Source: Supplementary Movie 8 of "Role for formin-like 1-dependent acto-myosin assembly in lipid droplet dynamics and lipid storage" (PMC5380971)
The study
Lipid droplets (LDs) store triacylglycerol, and neighbouring LDs can cluster, fuse or come apart. The authors use live and super-resolution imaging, protein depletion and in vitro assays to ask whether actin, non-muscle myosin IIa and the actin-regulating formin FMNL1 play a part in LD behaviour.

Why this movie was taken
To follow FMNL1 and LDs together in living cells. U2OS human osteosarcoma cells were transfected with GFP-FMNL1 (green) and given 200 µM oleic acid overnight, which loads them with LDs. LDs are stained with LipidTOX deep red (red). Live Airyscan microscopy, one image every 925 ms; the printed clock runs from 0 s to 2.8 s, so there are only about four distinct time points. Very small field; scale bar 0.5 µm. Two panels: left, the colour merge; right, a single channel in grey, probably the LDs (not stated). Arrowheads drawn by the authors point to LDs of interest, an arrow to GFP-FMNL1 signal of interest.

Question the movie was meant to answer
Where is FMNL1 relative to neighbouring LDs, and do its position or amount and the LDs' arrangement change over time?

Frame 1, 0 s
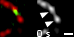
These U2OS cells store fatty acid supplied as oleic acid in lipid droplets, each a triacylglycerol core wrapped in a phospholipid monolayer and proteins. Neighbouring droplets can touch and separate, or merge their cores. FMNL1 is a formin: in other systems, formins nucleate and elongate unbranched actin filaments, on which non-muscle myosin IIa can pull. An FMNL1-built actin patch between droplets could therefore hold them together, push them apart or help divide them. The movie asks where FMNL1 sits and whether droplet arrangement changes with it; actin and myosin are not labelled here.

At 0 s the droplets lie in a curved chain, and GFP-FMNL1 is concentrated in one compact patch, roughly 0.3 µm long, at the junction between the terminal droplet and its neighbour. The patch is brightest on the neighbour's flank and reaches the thinnest part of the neck, with a much fainter speck beside its outer end. LipidTOX dims by more than half in this neck, but it dims just as much between the neighbour and the droplet behind, where FMNL1 is scarce, so FMNL1 does not simply mark every droplet contact. The neck could be continuous lipid, or two closely apposed droplets blurred together, since they are near the resolution limit. FMNL1 is thus placed at one droplet contact, but one frame cannot say whether that contact is forming, stable or coming apart, or whether FMNL1 acts on it.

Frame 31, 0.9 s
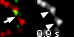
The two marked droplets are starting to come apart: the terminal droplet has moved about 0.15–0.2 µm outward in under a second, while its neighbour shifted less and in roughly the same direction. Their centres are now nearly 0.1 µm farther apart, and the LipidTOX bridge is thinner and dimmer. The terminal droplet tapers back toward its neighbour, as if a contact or lipid neck were resisting a pull, though blur could also join two separated surfaces.

GFP-FMNL1 stays at the junction, on the neighbour's side, as a wedge slightly smaller than before, and does not travel with the departing droplet. FMNL1-built actin with myosin IIa could be driving the separation, but so could a microtubule motor pulling the terminal droplet. The neighbour is also spaced farther from the droplet behind it, where little FMNL1 is seen, so stretching is not confined to the FMNL1 site. The faint droplet beyond the terminal one is brighter and appears to touch it, possibly because of a focus change.

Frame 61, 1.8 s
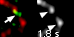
The two droplets have now come apart. The LipidTOX bridge has dropped to background and their centres are about a tenth farther apart, mainly because the terminal droplet kept moving outward. The neighbour's end has rounded up, while the terminal droplet keeps a tapered tail pointing back at the gap. That shape fits a link that gave way near the neighbour, but whether it was a lipid neck that broke or only an adhesion between two droplets remains open.

GFP-FMNL1 now reaches from the neighbour's tip into the gap, as a band that ends about 0.1 µm from the terminal droplet's tail. The patch on the neighbour has hardly changed in brightness since 0.9 s; the gain comes from the faint speck beside it, which has become about three times brighter in almost the same place. This looks less like the old patch spreading than like a second FMNL1 focus strengthening in the opening gap. FMNL1 was therefore at the contact before it was lost, and more appears beside it as it is lost. Local recruitment with actin assembly is a possible cause, but the focus may simply have come into the imaging plane. The spacing behind the neighbour has not widened further and LipidTOX still joins those droplets, though more dimly, so only the contact marked by FMNL1 has parted.

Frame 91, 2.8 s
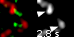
The separation is now complete and still widening, with both droplets moving. The terminal droplet continues outward while its neighbour swings the opposite way, each by about 0.1 µm, so their centres are about a quarter farther apart than a second ago, with no LipidTOX between them. Other droplets in the field shift far less, so this is not whole-cell drift. The neighbour also draws back toward the droplet behind it, returning that stretched spacing from about 0.6 to 0.5 µm, its value at 0 s. That fits elastic recoil after a lost link, though active pulling on both sides remains possible. The neighbour brightens while the terminal droplet dims, so some movement through the focal plane is likely too.

The GFP-FMNL1 band stays almost in place as the neighbour slides partly off it, now touching only that droplet's flank, and the terminal droplet's tail has withdrawn about 0.1 µm farther from its other end. FMNL1 is therefore possibly held by something other than the lipid surface, perhaps actin. The part nearest the neighbour has dimmed by about a quarter, so the signal there is not still building. Two faint specks beside the terminal droplet have also brightened, one now touching it, through recruitment or entry into focus.

The tapered tail persists, although surface tension should round free oil well within a second, so a tether or a tiny attached droplet is likelier than the relic of a broken oil neck. FMNL1's presence before and during separation fits a role in it, but does not prove one.

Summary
Lipid droplets store triacylglycerol, and how neighbours touch or part affects droplet number, size and access to lipases. Formins such as FMNL1 build actin filaments that myosin could pull on, but neither actin nor myosin is labelled here.

At 0 s, two droplets in a chain are joined by LipidTOX signal, with a compact FMNL1 patch at their junction. By 0.9 s, the terminal droplet has moved outward and the bridge has thinned, while FMNL1 stays on the neighbour's side. At 1.8 s, the bridge is gone and a second FMNL1 focus beside the patch has brightened, so a band extends into the gap. By 2.8 s, the droplets have moved in opposite directions, and the band touches only the neighbour's flank. Their centres go from about 0.7 to 1.0 µm apart. The neighbour stays with the chain behind it: that spacing stretches from about 0.5 to 0.6 µm, then returns to 0.5 µm after the link is lost. This is a dissociation; whether it split one continuous lipid body or separated two touching droplets is unresolved.

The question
The movie answers the descriptive question clearly for this one pair. FMNL1 sits at the contact before separation (0 s), stays there as the bridge thins (0.9 s), and spans much of the gap once the bridge is lost (1.8 s). At 2.8 s it remains near its original place while the droplets leave it. Its amount shows no simple rise. The patch on the neighbour is brightest at 0 s and weakest at 2.8 s; only the adjoining focus strengthens, about threefold between 0.9 and 1.8 s, and focus changes could contribute.

The movie answers the causal question only partly. Two neighbouring contacts start with equally dim LipidTOX necks and both stretch, but only the one with FMNL1 parts, which fits a role in dissociation. A single event in four frames, with overexpressed FMNL1 and no depletion, cannot show that FMNL1 drives it. In the same study's Supplementary Movie 11, FMNL1 is beside a pair both when they are apart and when they meet again, so its presence alone does not dictate separation.

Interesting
First, the FMNL1 band holds its place while both droplets move, so it may be anchored to actin or another structure rather than to lipid. My confidence is low to moderate, since signal could also be lost and replaced between frames. The same study's Supplementary Movies 12 and 13 show LifeAct and FMNL1 together near parting droplets, and Movie 9 shows myosin IIa at such a site, which makes actin plausible. Imaging all three together, with and without formin inhibition, would test whether actin holds the band.

Second, the terminal droplet keeps a tapered tail toward its former neighbour from 0.9 to 2.8 s. Free oil should round up quickly, so a tether, continued pulling or a tiny attached droplet is likely. In Supplementary Movie 10 a droplet also tapers away from the parting site, so a tail need not be left by a broken link. Super-resolution imaging with ER and microtubule markers, or correlative electron microscopy, could separate these causes.

Third, FMNL1 specks beside the terminal droplet come and go: one appears at 0.9 s and is nearly lost at 1.8 s, and two are bright by 2.8 s, one touching the droplet. They could mark a new actin site, perhaps at its contact with the faint droplet beyond. My confidence is low, because focus could explain it; fast volumetric imaging of many contacts would show whether FMNL1 arrival predicts separation.

